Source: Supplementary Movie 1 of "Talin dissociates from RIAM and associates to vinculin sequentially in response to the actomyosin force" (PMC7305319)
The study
The authors use a cell-free microscopy assay with purified proteins to test how the actomyosin cytoskeleton affects the binding of partner proteins to different parts of talin, a focal adhesion protein. Talin constructs are fixed on disk-shaped micropatterns (designed 5 µm wide, 30 µm apart) on a passivated coverslip.

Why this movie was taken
It tests one construct, talin R1-R2-R3, which also carries a C-terminal actin-binding domain (R13). EGFP-vinculin head (Vh, 100 nM) is in solution. Three stacked panels: top, Vh without actomyosin; middle, Vh with actomyosin (AM: 2.4 µM actin, 2% Alexa594-labelled, and 50 nM myosin II); bottom, labelled actin in the actomyosin condition. Colours are the ImageJ fire scale and show intensity only: dark blue is low, then purple, orange, yellow, and white is high. One image every 30 s, 0 to 2400 s on the printed clock. Scale bar 10 µm.

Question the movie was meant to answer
How does Vh signal on the talin disks behave over time with and without actomyosin, and how does it relate to the actin signal?

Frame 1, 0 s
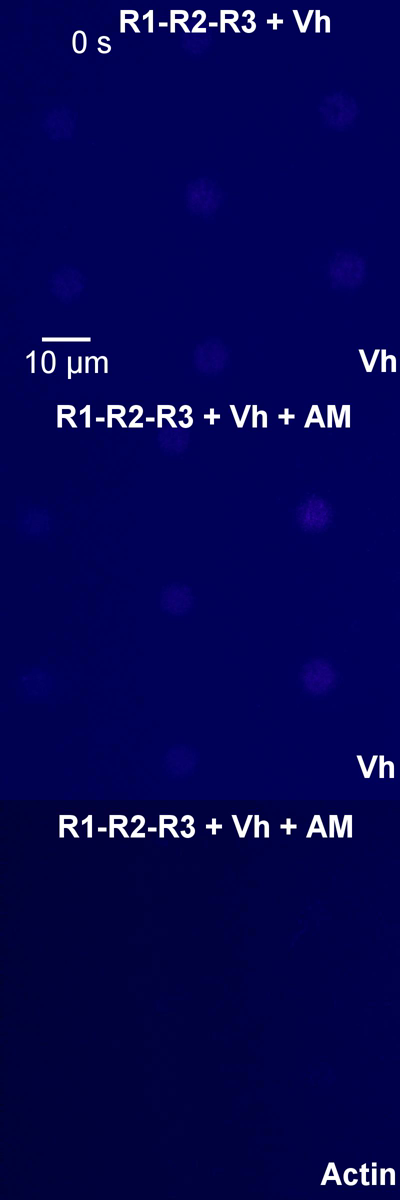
Talin links integrins to actin, and its rod is a chain of helical bundles, several of which hide vinculin-binding helices in their core. In other work, pulling on the rod unfolds these bundles, R3 most easily, and exposes the helices to vinculin head (Vh). Here talin R1-R2-R3 is anchored on the disks, and its R13 domain can catch actin filaments. Myosin II can slide those filaments against the fixed talin and so could supply the pull. Vh lacks the vinculin tail, the main actin-binding part, so its build-up on a disk should report binding to talin rather than to actin. The experiment asks whether actomyosin changes that binding, compared with Vh alone.

At time zero, a little Vh already marks the talin disks in both conditions, just above the signal from Vh in solution, so some sites are probably accessible without a built network. Disks differ in brightness within each field, perhaps through talin density or illumination, so each is best compared with itself over time. Actin is barely above background: the close-up shows only faint, thread-like traces at two places matching the brighter Vh disks, perhaps the first filaments captured by R13. No contractile network is visible yet, so this is close to a shared baseline.

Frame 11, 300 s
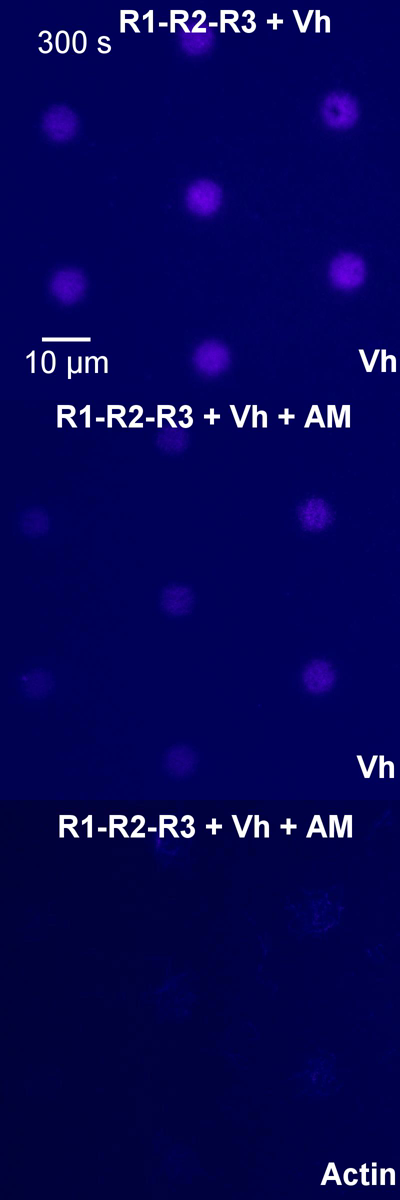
Vh is loading onto talin without any actomyosin: every disk in the Vh-only field brightens steadily and fairly evenly from the start and is still gaining at 300 s. Because nothing pulls on talin in this field, some vinculin-binding helices must be reachable without force, probably as R1-R3 bundles open transiently by thermal motion and Vh traps the exposed helices. Progressive loading over minutes fits such slow access, though the binding kinetics of 100 nM Vh could also contribute.

With actomyosin, Vh also rises on every disk, including the initially brightest ones, but gains only about a quarter to a half as much. Meanwhile actin becomes clearer on several disks from about 150 s, and by 300 s forms faint, thread-like meshes there, consistent with capture by R13. So there is no sign yet that actomyosin boosts Vh binding. The gap opens within the first minute, before much actin is visible, so filaments blocking access are a weak explanation; lower talin density or different Vh delivery could produce it, and the sparse network probably pulls too little to compensate. The disks with most actin also carry more Vh, but they did so from the start, so this match does not show force-driven binding.

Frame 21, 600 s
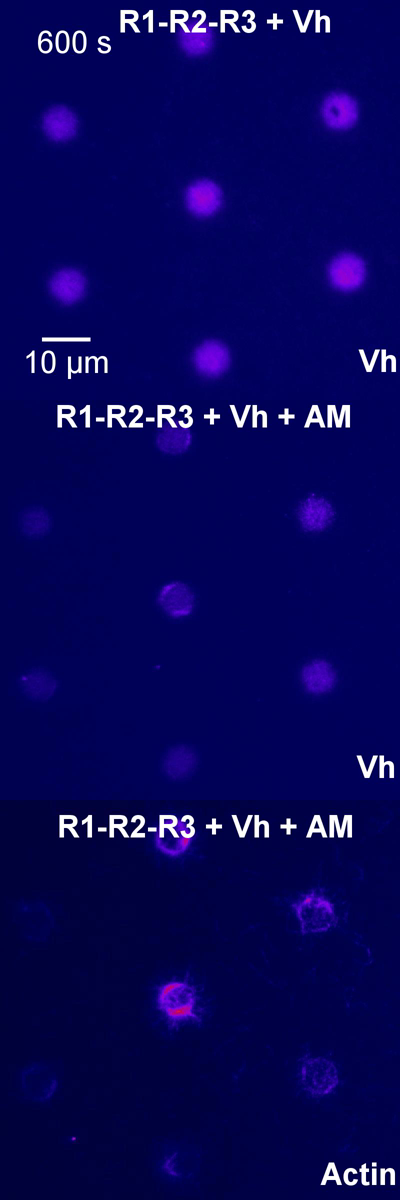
Talin R13 now anchors a real actin network, and Vh begins to follow it locally. Filaments concentrate into arcs on opposite edges of the central disk by about 450 s, then thicken quickly into a ring with short outward spikes by 600 s. The top disk gains a similar ring and the others weaker ones. Ongoing polymerization and capture probably supply the filaments, while myosin, not labelled here, may bundle and pull them.

On the central disk, Vh changes from a fairly even patch to brighter arcs matching the densest actin; the first emerges around 510 s and the opposite one around 570 s, each about a minute after its actin arc. A fainter Vh arc begins on one edge of the top disk at about 570 s. This order and placement fit actomyosin stretching talin and exposing vinculin-binding helices, but bleed-through from the bright actin label must be excluded. The effect is still only local: averaged over the whole disk, the central one gains no more Vh than the right-hand disks, which have thinner networks and no arcs.

The earlier match between most actin and most initial Vh no longer holds, since the central disk started dimmer in Vh yet now leads in actin. Without actomyosin, Vh still rises evenly and without such arcs, at a little over half its earlier rate, as expected if the most accessible sites fill first.

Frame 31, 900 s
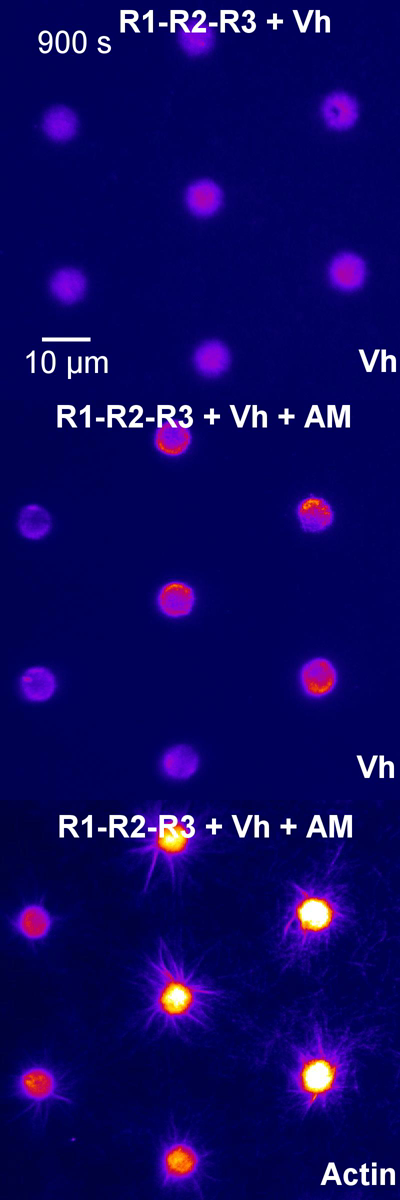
Actomyosin now drives Vh loading beyond the force-free level: by 900 s the top, central and right-hand actomyosin disks match or outshine the brightest Vh-only disks. Those Vh-only disks are themselves still loading, gaining about a quarter over the interval, so the actomyosin effect is a faster gain, roughly five times theirs on these four disks, rather than binding against a plateau. On the two right-hand disks, actin first thickens into one-sided crescents, plain by 660-690 s, spreads inward across the disk, and by 900 s is very dense, with bundles radiating outward. Vh follows about one to two minutes after the crescents begin, rising first at those same edges from about 690 s and plainly by 810 s. This repeated order supports actin anchored by R13 being pulled by myosin, unfolding R1-R3 so that Vh locks onto the exposed helices. The force itself is not seen.

Bleed-through now looks unlikely as the main source: Vh stays patchy on the disks and is not visible on the bright radial bundles, although actin display saturation limits finer comparison. Disks with less actin, on the left and at the bottom, start their faster Vh gain at about 780-840 s and gain less, so timing probably reflects when each network assembles.

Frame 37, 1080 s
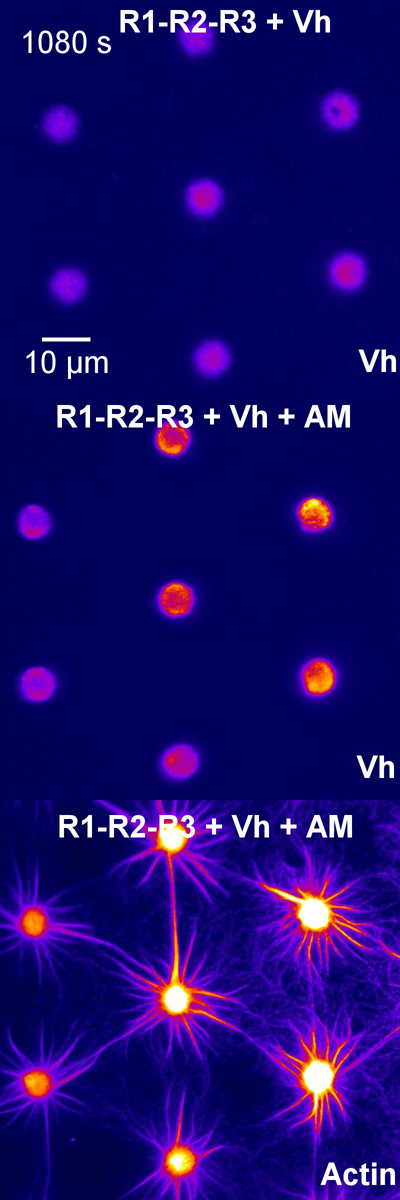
Actomyosin is now recruiting Vh across whole talin disks rather than mainly at their rims. On the right-hand disks Vh spreads inward from the edges that loaded first, and the central disk fills more evenly. This suggests that progressively more talin molecules are being stretched open. The left and bottom disks, whose actin is still thinner, keep gaining Vh too, by roughly half or more, and their discs also fill evenly. The Vh-only disks continue their slow, uniform rise, so unforced talin is still taking up Vh, but far more slowly.

Around the disks, fine filaments lengthen and gather into thick radial bundles, probably zipped together by myosin II. One bundle from the central disk and one from the disk above it lengthen toward each other, meet at about 990-1020 s, and form a straight bridge that then thickens. Its straightness suggests tension but does not prove it. Vh loading began before this bridge, and no distinct Vh focus marks its attachment, so each disk's own network is probably sufficient to pull. Even the brightest bundles show no Vh, further weakening the bleed-through explanation.

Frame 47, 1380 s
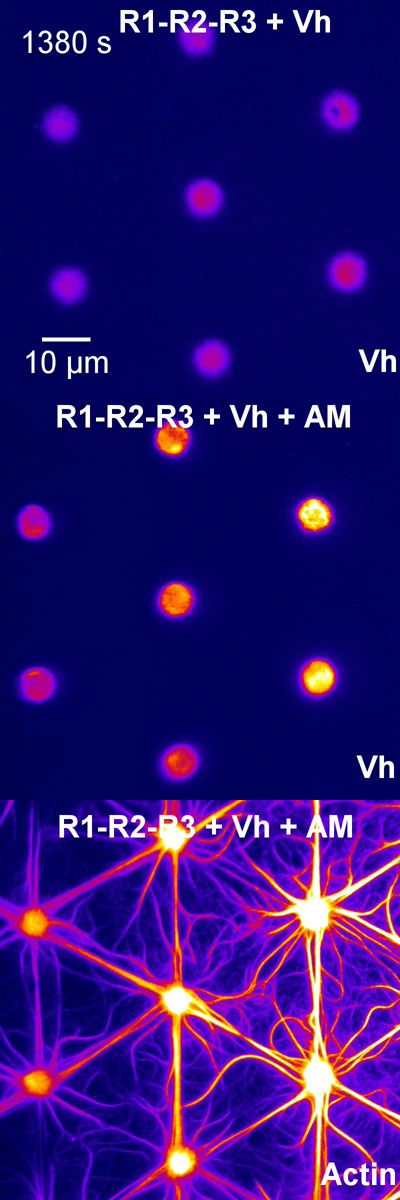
Myosin is probably now joining separate actin asters into one shared network, while talin keeps gaining Vh. Radial bundles from neighbouring disks meet and merge into straight bridges: the central disk is linked to both left disks and the lower right one by about 1140 s, and to the bottom disk by 1170-1230 s. The two right-hand disks are joined by 1230-1290 s. Bundles anchored at both ends run straight, as expected under tension, whereas others bend and look slack. The network is still remodelling: between 1320 and 1380 s the central disk's upper bridge thins and a bundle to its upper right buckles, perhaps through slippage or rupture.

Vh does not jump when bridges form. It climbs gradually on every disk, by about 60% on the actin-rich right-hand ones and by a third to nearly a half on the others, including the left ones. Talin opening therefore seems to follow each disk's own actin more than its connections. Vh-only disks also rise, by about 15%, and the thick bridges still carry no visible Vh.

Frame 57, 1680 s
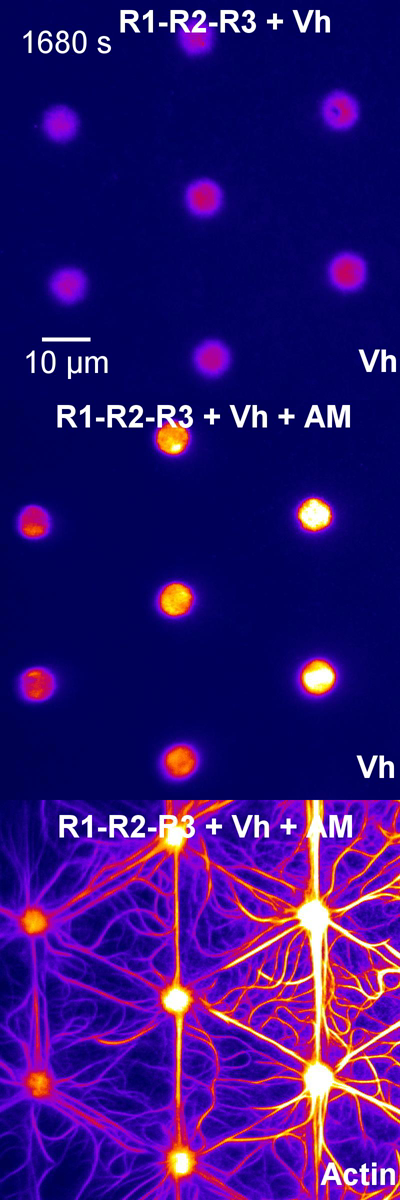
Actomyosin bridges are now failing and re-forming, yet talin keeps gaining Vh. The bridge from the central disk to the lower right one slackens and is lost as a straight link by about 1410 s, then re-forms by 1590-1620 s, while a new straight link to the upper right disk appears by 1440 s. The straight link from the central disk to the lower left one is lost by 1440 s. The link to the upper left disk holds until about 1590 s, then frays into thin strands by 1620 s. The central disk's upper bridge thickens again, then thins by 1680 s, while the bridge between the right-hand disks persists. Loose, curved bundles multiply between the disks, probably through continued polymerization and the recoil or slippage of broken bundles, though severing by myosin is also possible.

Vh does not fall on the disks that lose bridges: the central and left disks each gain about a quarter or more, although the left disks' actin cores start to dim after about 1560 s, and the right-hand disks approach display saturation. Each disk's remaining actin may keep pulling, or bound Vh may hold talin open, as other work describes vinculin preventing talin refolding (PMC10354202); this movie cannot separate these. Without actomyosin, Vh rises only slightly.

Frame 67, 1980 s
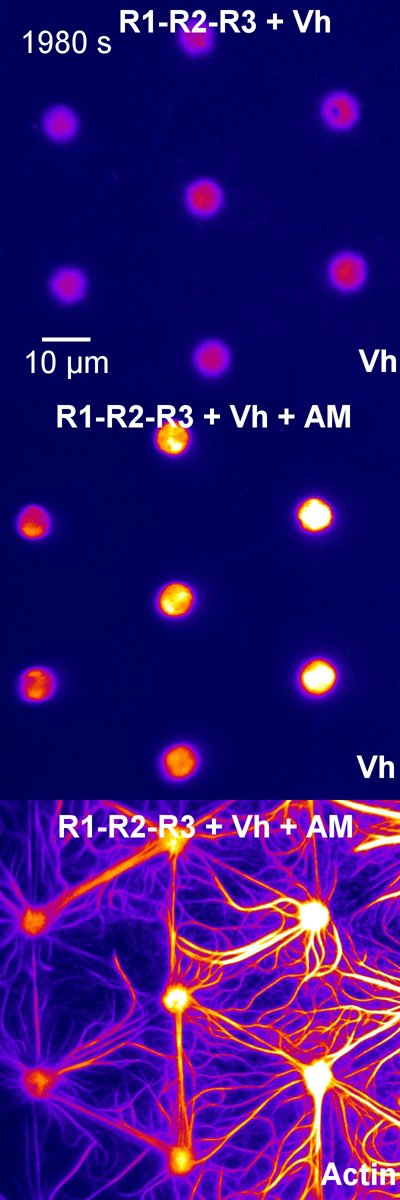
Actomyosin is now breaking and reorganising faster than talin loses Vh, so bound Vh appears largely insensitive to which bridges survive. The thick bridge between the right-hand disks, the strongest in the network, ruptures between 1680 and 1710 s, leaving loose, curved bundles in the gap; a thinner link partly re-forms by 1800 s and is lost again by about 1860 s. The link between the two left disks collapses by 1740 s, and only a thin strand joins them by 1980 s. Between 1920 and 1980 s the central disk abruptly loses most of its bundles toward the upper left, and a long curved bundle there is reduced to a bent remnant, probably through rupture or detachment under contraction. Straight links persist from the central disk to the bottom and lower right ones, and the top-to-upper-left bridge stays thick, so tension is probably being redistributed rather than lost everywhere.

The actin cores of the central, bottom and left disks dim, the bottom one sharply around 1800 s, yet their Vh still rises by 10-20%. That favours stable Vh binding that keeps talin open, although remaining bundles could still pull. The right-hand disks are near display saturation, hiding further gains, and Vh-only disks continue their slow rise.

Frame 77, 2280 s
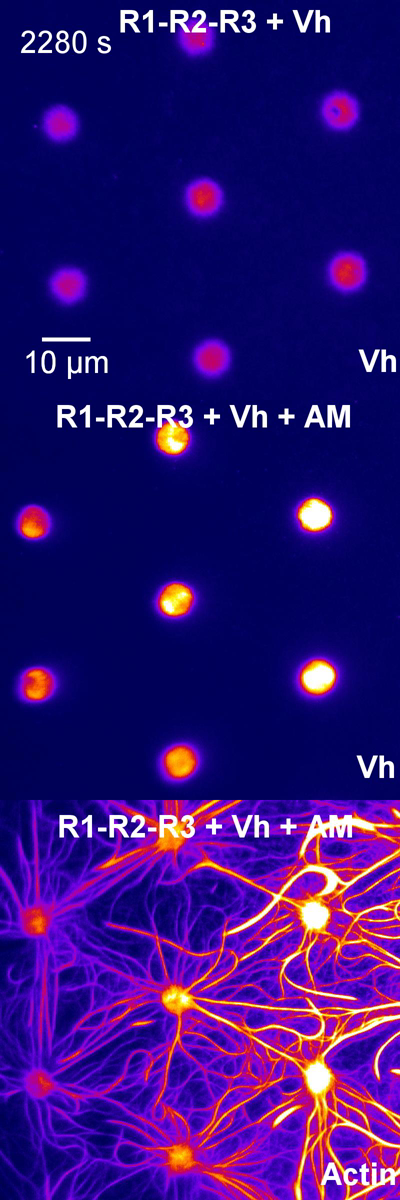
Actin's straight links are now failing across the left and upper parts of the network, yet talin keeps its Vh. The central-to-bottom link is gone by 2040 s. The central-to-top and top-to-upper-left links both survive to 2160 s but are lost by 2190 s, within 30 s of each other, probably through rupture or detachment under contraction; a shared event is possible because both end on the top disk. The central disk stays tied to the lower right one by a straight bundle throughout, so some tension probably persists there. Loose, curved filaments occupy the gaps, and thin strands reconnect the top and upper left disks by 2280 s, so assembly continues.

The actin cores of the central, bottom and left disks also dim, yet central Vh holds and the bottom and left disks still gain roughly a tenth. Falling actin without falling Vh fits bound Vh keeping talin open and argues further against bleed-through. However, bleaching may contribute to the actin loss, and short remaining filaments could still pull. The right-hand disks stay near saturation in both signals, and Vh-only disks still rise slowly, also by a little under a tenth.

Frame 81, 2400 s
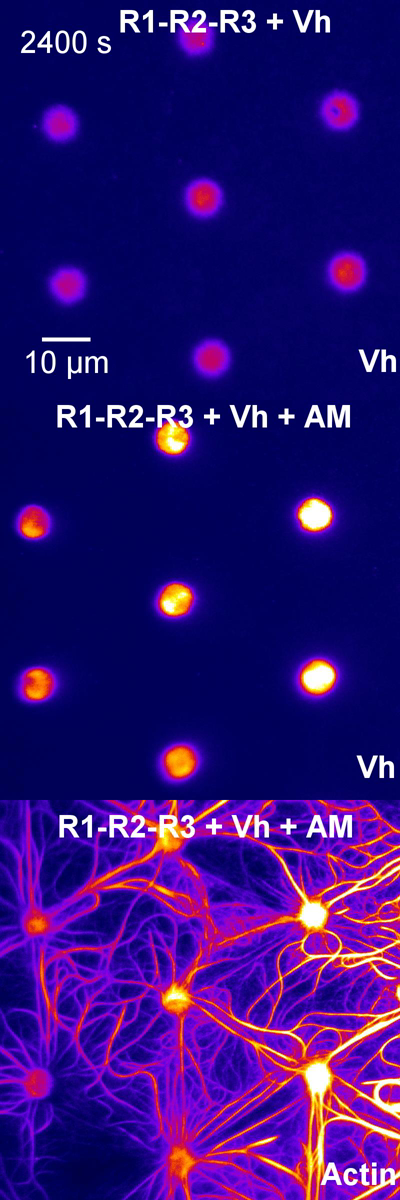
Actomyosin is still turning over within tens of seconds, while Vh on talin holds steady. A thick, bent bundle near the upper right disk swings into the gap below the top disk by 2370 s, when a thick straight link also joins the upper right and central disks; by 2400 s both have splayed into thinner strands, probably as crosslinks slip or myosin pulls the filaments apart. The long-lived straight link from the central to the lower right disk slackens into curved bundles by 2370 s. Bundles between the top and upper left disks gather into a thicker bridge, and a thin straight link from the central to the bottom disk re-forms. Links from the lower left disk to the central and bottom disks appear only briefly. The network is thus remaking links as it loses others.

Vh barely changes through this, apart from a small gain on the lower left disk, consistent with long-lived binding, although pulling by each disk's own actin could also sustain it. All actomyosin disks end brighter than any Vh-only disk, most where actin is densest, even though the Vh-only disks have kept rising and carry about twice their 600 s signal. Overall, this supports actomyosin exposing additional Vh sites in R1-R3; force itself was never measured.

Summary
Talin R1-R2-R3, fixed on disks, captures actin through R13; myosin II can then pull those filaments against the anchored protein, probably unfolding the bundles and exposing sites for Vh. Without actomyosin, Vh loads evenly from the start, slows after the first 300-600 s but never stops, and about doubles between 600 and 2400 s, so some sites open without applied force. With actomyosin, Vh initially lags. Actin forms sparse meshes by 300 s and edge arcs and rings by 450-600 s, then dense asters by 900 s. Vh follows, first at the same edges (from about 510 s on the central disk, 690 s on the right-hand disks), then across whole disks by 1080 s. By 1380 s actin bundles bridge neighbouring asters. Bridges then break, buckle and re-form until 2400 s; the thickest ruptures within 30 s, between 1680 and 1710 s. Several actin cores dim after about 1560 s, yet Vh holds or still rises. Bound Vh probably stabilises open talin, although local pulling may persist.

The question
Without actomyosin, Vh rises fastest at first, then slowly and uniformly to the end, without a true plateau. With actomyosin, it starts lower (600 s), overtakes on the top, central and right-hand disks by about 900 s and on every disk by about 1200 s, and ends higher on all of them, most where actin is densest. Vh gain follows actin assembly by about one to two minutes, begins at actin-rich edges, and later outlasts actin loss; bundles between disks carry no visible Vh. The movie clearly shows these behaviours, but only partly answers why. Force is inferred, myosin is unlabelled, no actin-only or talin-mutant control is shown, and display saturation hides late gains on the right-hand disks. In the study's R7-R8 movie, dense actin asters bring only a small Vh rise, which argues against bleed-through, assuming similar display scales.

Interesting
First, Vh loads more slowly with actomyosin until about 600 s. The lag is present in the first minute, before much actin is visible, so obstruction by filaments is a weak explanation; talin density or free Vh might differ. In another movie of the same construct the actomyosin disks start brighter than the Vh-only disks, so baselines vary between preparations; low confidence. Calibrated talin density and actin without myosin, or with blebbistatin, would separate these.

Second, Vh holds or rises while actin dims on the central, bottom and left disks (about 1680-2400 s). Bound Vh may act as a lock, giving talin a memory of past pulling; other work describes vinculin preventing talin refolding (PMC10354202). Retention is clear, but its cause is only moderately supported, because residual filaments could pull and bleaching may dim actin. Depolymerizing actin, washing out free Vh and photobleaching bound Vh would test this.

Third, actin and then Vh appear first at disk edges. Edge talin may capture filaments arriving from outside, or be denser there. The pattern is clear on four disks (central, top and both right-hand ones); its cause is uncertain. Labelled talin and varied disk sizes would help.

